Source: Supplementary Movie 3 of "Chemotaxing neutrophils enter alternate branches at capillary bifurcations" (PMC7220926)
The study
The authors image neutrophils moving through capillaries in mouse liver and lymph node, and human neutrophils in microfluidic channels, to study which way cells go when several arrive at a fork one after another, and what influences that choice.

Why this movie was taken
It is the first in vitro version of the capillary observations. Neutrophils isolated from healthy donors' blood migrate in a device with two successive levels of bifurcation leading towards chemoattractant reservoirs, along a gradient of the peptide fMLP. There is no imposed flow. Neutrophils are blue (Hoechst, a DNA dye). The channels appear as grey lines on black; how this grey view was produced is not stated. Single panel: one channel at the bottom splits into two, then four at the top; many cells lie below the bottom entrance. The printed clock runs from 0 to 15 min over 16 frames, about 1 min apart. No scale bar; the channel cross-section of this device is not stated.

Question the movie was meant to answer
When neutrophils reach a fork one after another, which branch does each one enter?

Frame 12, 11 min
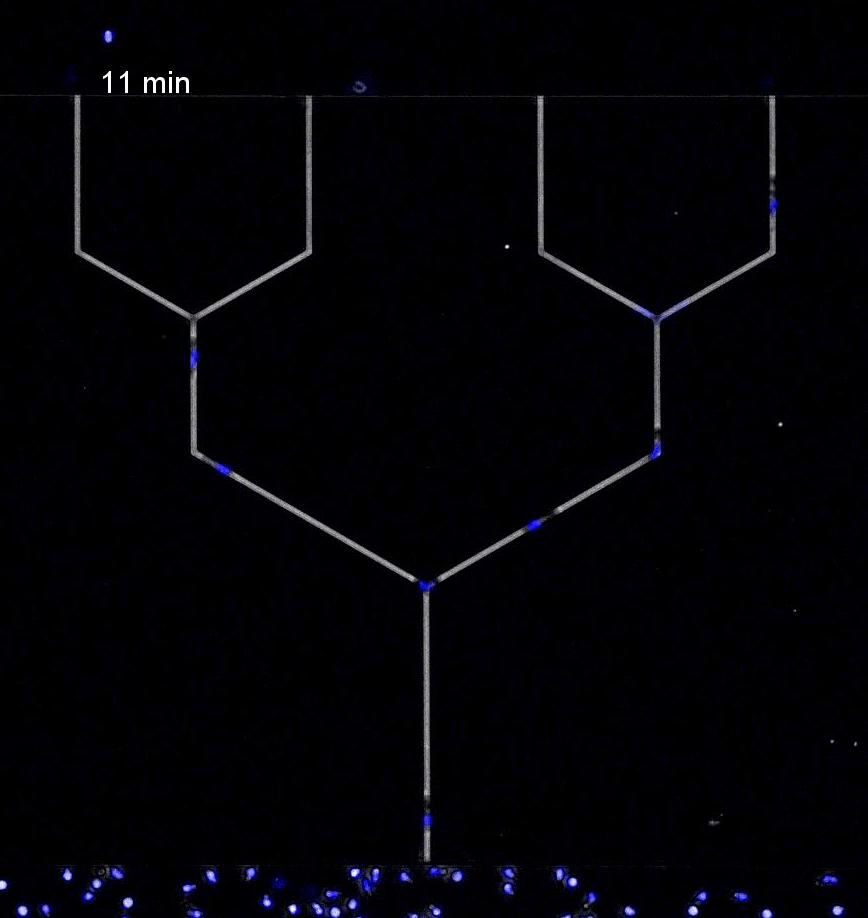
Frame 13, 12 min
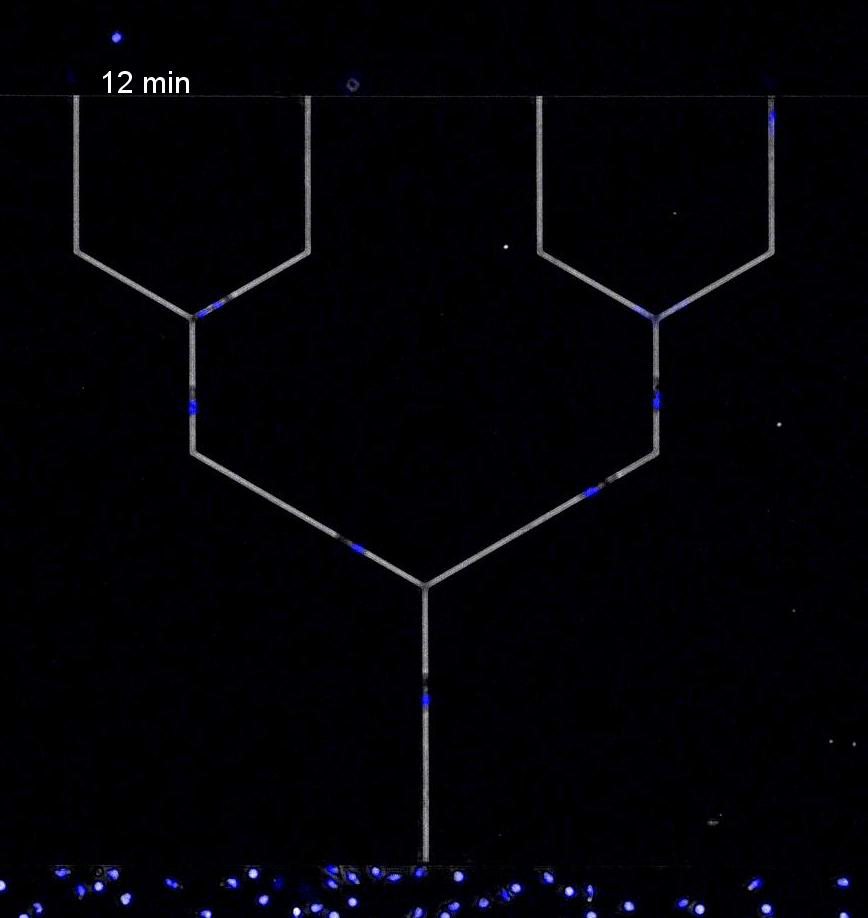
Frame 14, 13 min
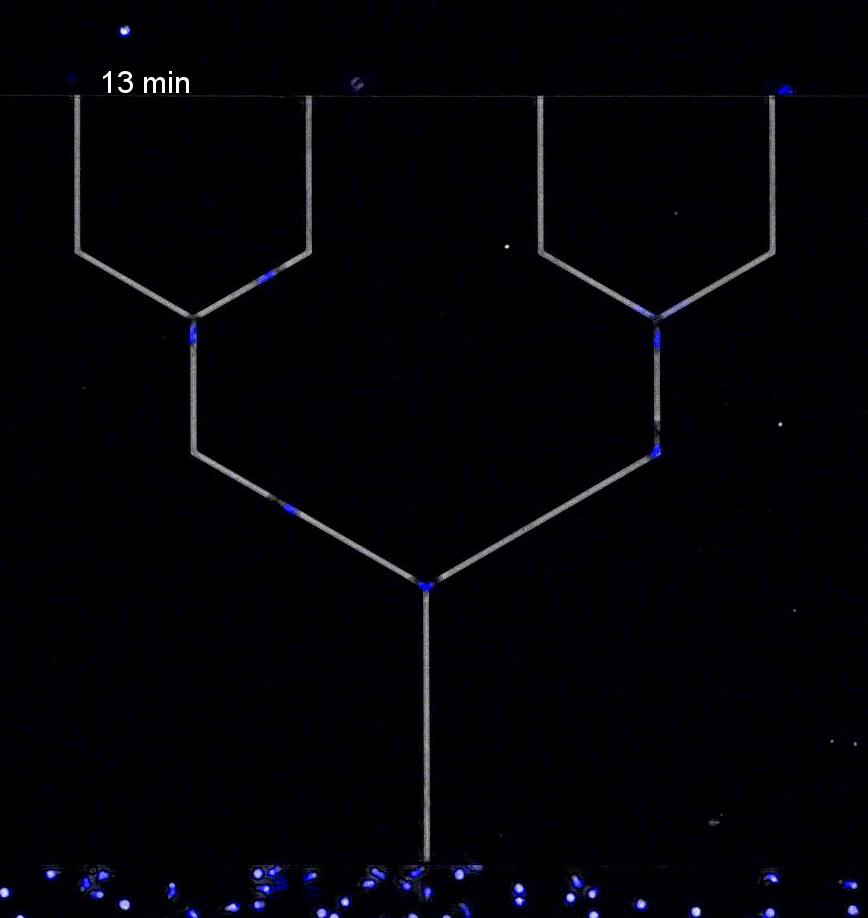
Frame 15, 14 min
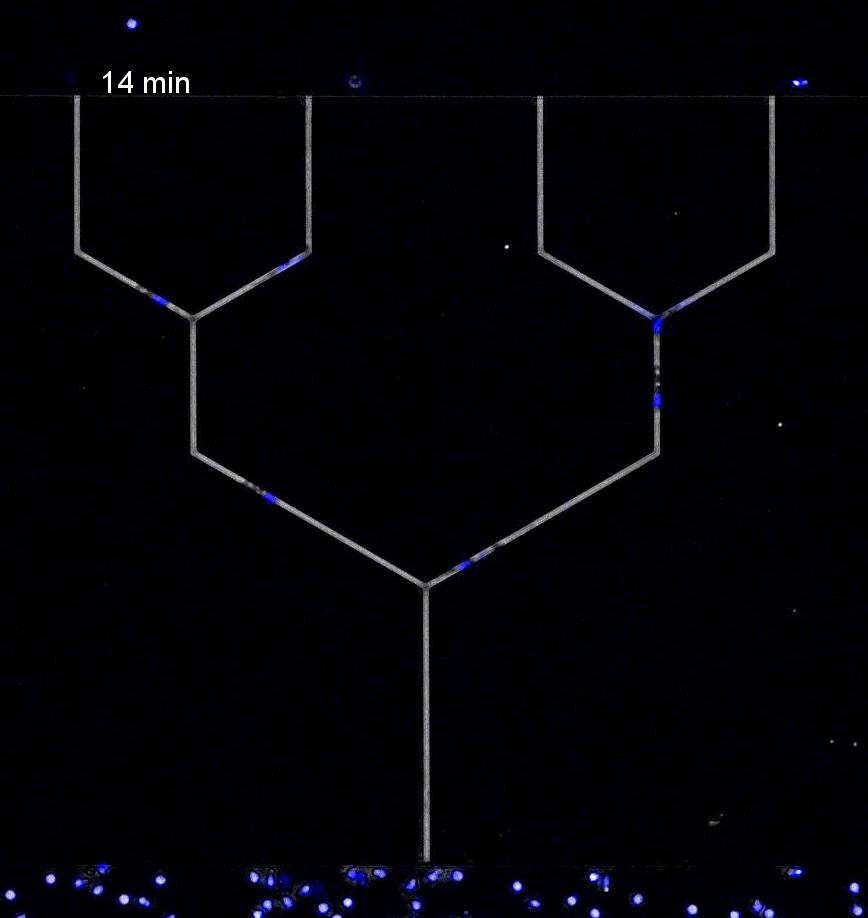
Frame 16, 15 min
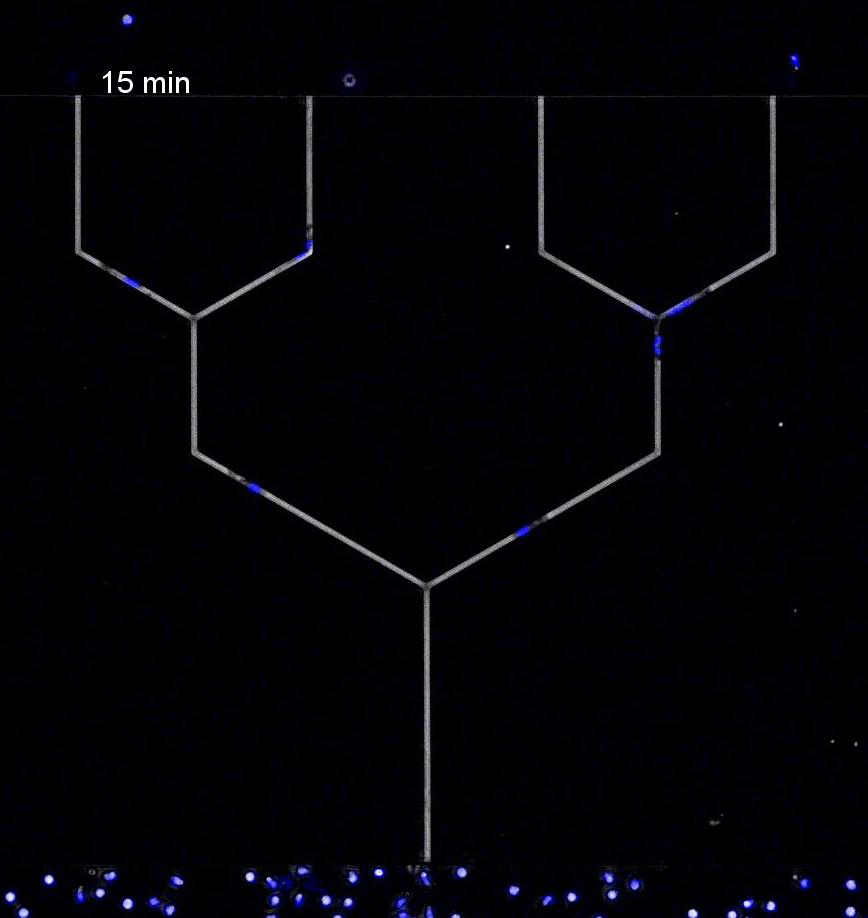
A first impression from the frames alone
Network-wide slowing begins just as the feeder empties and the first cell exits. Seen: after 13 min all six channel cells slowed, including the sixth in mid-arm (to about a third or less of its speed), and they stayed slow at 15 min. The onset coincides with two changes in the system: the seventh cell left the entry channel with no follower, and the first cell came out into the reservoir. Inference: an open feeder or a changed pressure path could alter the load on every cell at once. A flattening gradient or desensitisation could do the same. This is a single coincidence, but the timing gives a mechanical hypothesis beyond general decay.

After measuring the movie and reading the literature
Six neutrophils slow together once; cause unproven
In the last two frames all six tracked neutrophils in the branching channels moved about half as far per frame as before, but this is one event, the movie clock cannot be checked, and an earlier exit and an earlier empty entry channel were not followed by such slowing.

Human neutrophils climb an fMLP gradient through a channel that forks twice. The first reader saw all six cells slow after 13 min and linked this to the feeder emptying and the first cell leaving.

What could not be tested comes first. No acquisition times are available, and the one independent clock in the movie, the cells in the lower reservoir, does not decide. No cause is established.

The slowing is in the pixels: 6 of 6 cells, one event, one movie. Mean movement was 63-87 px per frame in nine earlier intervals and 38 px in each of the last two. Each cell fell to 0.26-0.73 of its own previous pace; 4 of 6 lie below the lowest of 29 earlier windows, 0.60.

It is uneven. Forks and bends slow cells, so I compared each with others crossing the same point earlier. C2 and C6, on the left, fall to 0.24-0.30. C5 and C7, on the right, stay inside the earlier range in 4 of 4 steps. C3 is slow at a fork holding a parked nucleus. But references are thin, and by each cell's own pace the two sides overlap, so a left-only effect is not shown.

The proposed trigger does badly. C1 is not the first exit: another cell left by frame 4, and 2 of 2 cells then in the channels kept normal speed. The feeder was also empty at frame 1 while that earlier cell moved 68 px. In Movie 4 no synchronous slowing occurs in 68 min, though a planted halving is recovered; there, cells without a close follower moved more, not less, though time confounds this.

A shorter real interval in the last frames is the largest share, about 40%. The drop is abrupt, shared and near one half. Methods allow 30 s to 3 min per cycle without giving this movie's interval, and if the channel is 5 um wide the printed clock implies three times the paper's speed. Against it, the printed labels run evenly and C5 and C7 would become unusually fast. A real shared slowdown, or coinciding local events, remain open. Plugging of both left outlets would fit the paper's gradient and fluid data, but the right subtree passed a similar state without such slowing, and tight-plug volume balance fails.

The paper does not report it. The nearest work found steady speed in fMLP channels for at least 10 min and no effect of tenfold dilution. One event at the end of a movie with a doubtful clock deserves low weight.

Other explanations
1. Real shared slowing from temperature, decaying gradient or desensitisation (about 30%). For: 6 of 6 ratios below 1; reservoir correlation drifts up from about frame 11. Against: C7, the newest cell, ran 120 and 114 px just before; the drop is a step, not a decay; the paper reports a fluorescein gradient maintained over 90 min in its single-fork device; median step in Movie 4 shows no sustained decline over 68 min. Untested: no tracer or temperature record here.

2. Coinciding local events (about 22%): C3 at the occupied fork, C5 at a bend, C7 at a fork, plus strong slowing of C2 and C6 in the left subtree. The left drop starts when both upper-left branches first hold a cell; shielding or plugging of both outlets would fit the paper's gradient and fluid data. Against: self ratios overlap between sides (left 0.26, 0.37, 0.61; right 0.48, 0.49, 0.73; 3 against 3), so a left-only effect is not shown; matched references for C2 and C4 are single cells; the right subtree had a parked nucleus at its fork and C1 in its upper-right branch at frames 11-13, and its followers did not fall to a third; tight plugs would need C6's step to equal C2+C4, and 23 against 26+58 fails.

3. Feeder emptying or an exit acting mechanically on all cells, the first reader's idea (about 8%). For: the feeder empties in the same interval (1 of 1 complete emptying after loading). Against: with the feeder empty at frame 1 the one upper-left cell still moved about 68 px, and its exit by frame 4 was followed by a mean of 98 px (2 of 2 cells not slowed). In Movie 4, lower-row cells with no follower within 60 px moved more, not less (8.2, n=757, against 6.7 px/30 s, n=571; p=2e-8, but confounded by time and links are not independent). Untested: refilling or blocking the feeder.

4. Tracking or registration error: excluded as the main cause (jitter at most 1.4 px against drops of tens of px).

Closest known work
Nearest: PMC2912851 (opened, passages). Human neutrophils in channels mostly keep constant speed to fMLP for at least 10 min, a few run fast for the first 100 um and then slow, and tenfold dilution of cells left speed unchanged (17 vs 18 um/min). Same setting; straight channels, individual not synchronous. It argues against strong speed coupling between cells.
PMC7220926 (opened, source): cells in channels of 25 um2 or less displace fluid and shield the gradient; same coupling ingredients, but it measures branch choice, not speed of distant cells.
PMC5789854 (opened, passages): fMLF maze speed 15.2 um/min; velocity declines over 4 h of imaging. A slow decline, not a one-frame step.
PMC10150694 (opened, passages): bifurcating channels, restricted to cells without neighbours, so it does not test coupling.
PMC13117676 (opened, passages): branch choice in cell trains in open-topped grooves; discusses junction resistance, not train speed.
What is left as new: only the single synchronous drop in 6 of 6 cells, with no cause. No search returned network-wide speed coupling.

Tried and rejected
Reservoir cells as an independent clock: nearest-neighbour distances and lag correlations with block bootstrap; intervals overlap, undecided. Uniform-factor test across six cells: a common factor is not excluded. Left-only slowing: suggested by position-matched ratios, not upheld by self ratios. Volume balance for tight plugs in the left subtree: fails. Movie 4 synchrony search: negative, planted halving recovered. Movie 4 follower test: sign opposite to the feeder idea, confounded by time. Movie 4 cell-ahead test: no difference (8.0 vs 7.9 px, p=0.90), which also speaks against slowing by a nearby cell ahead. Could not be run: timestamps, gradient tracer, feeder refill.

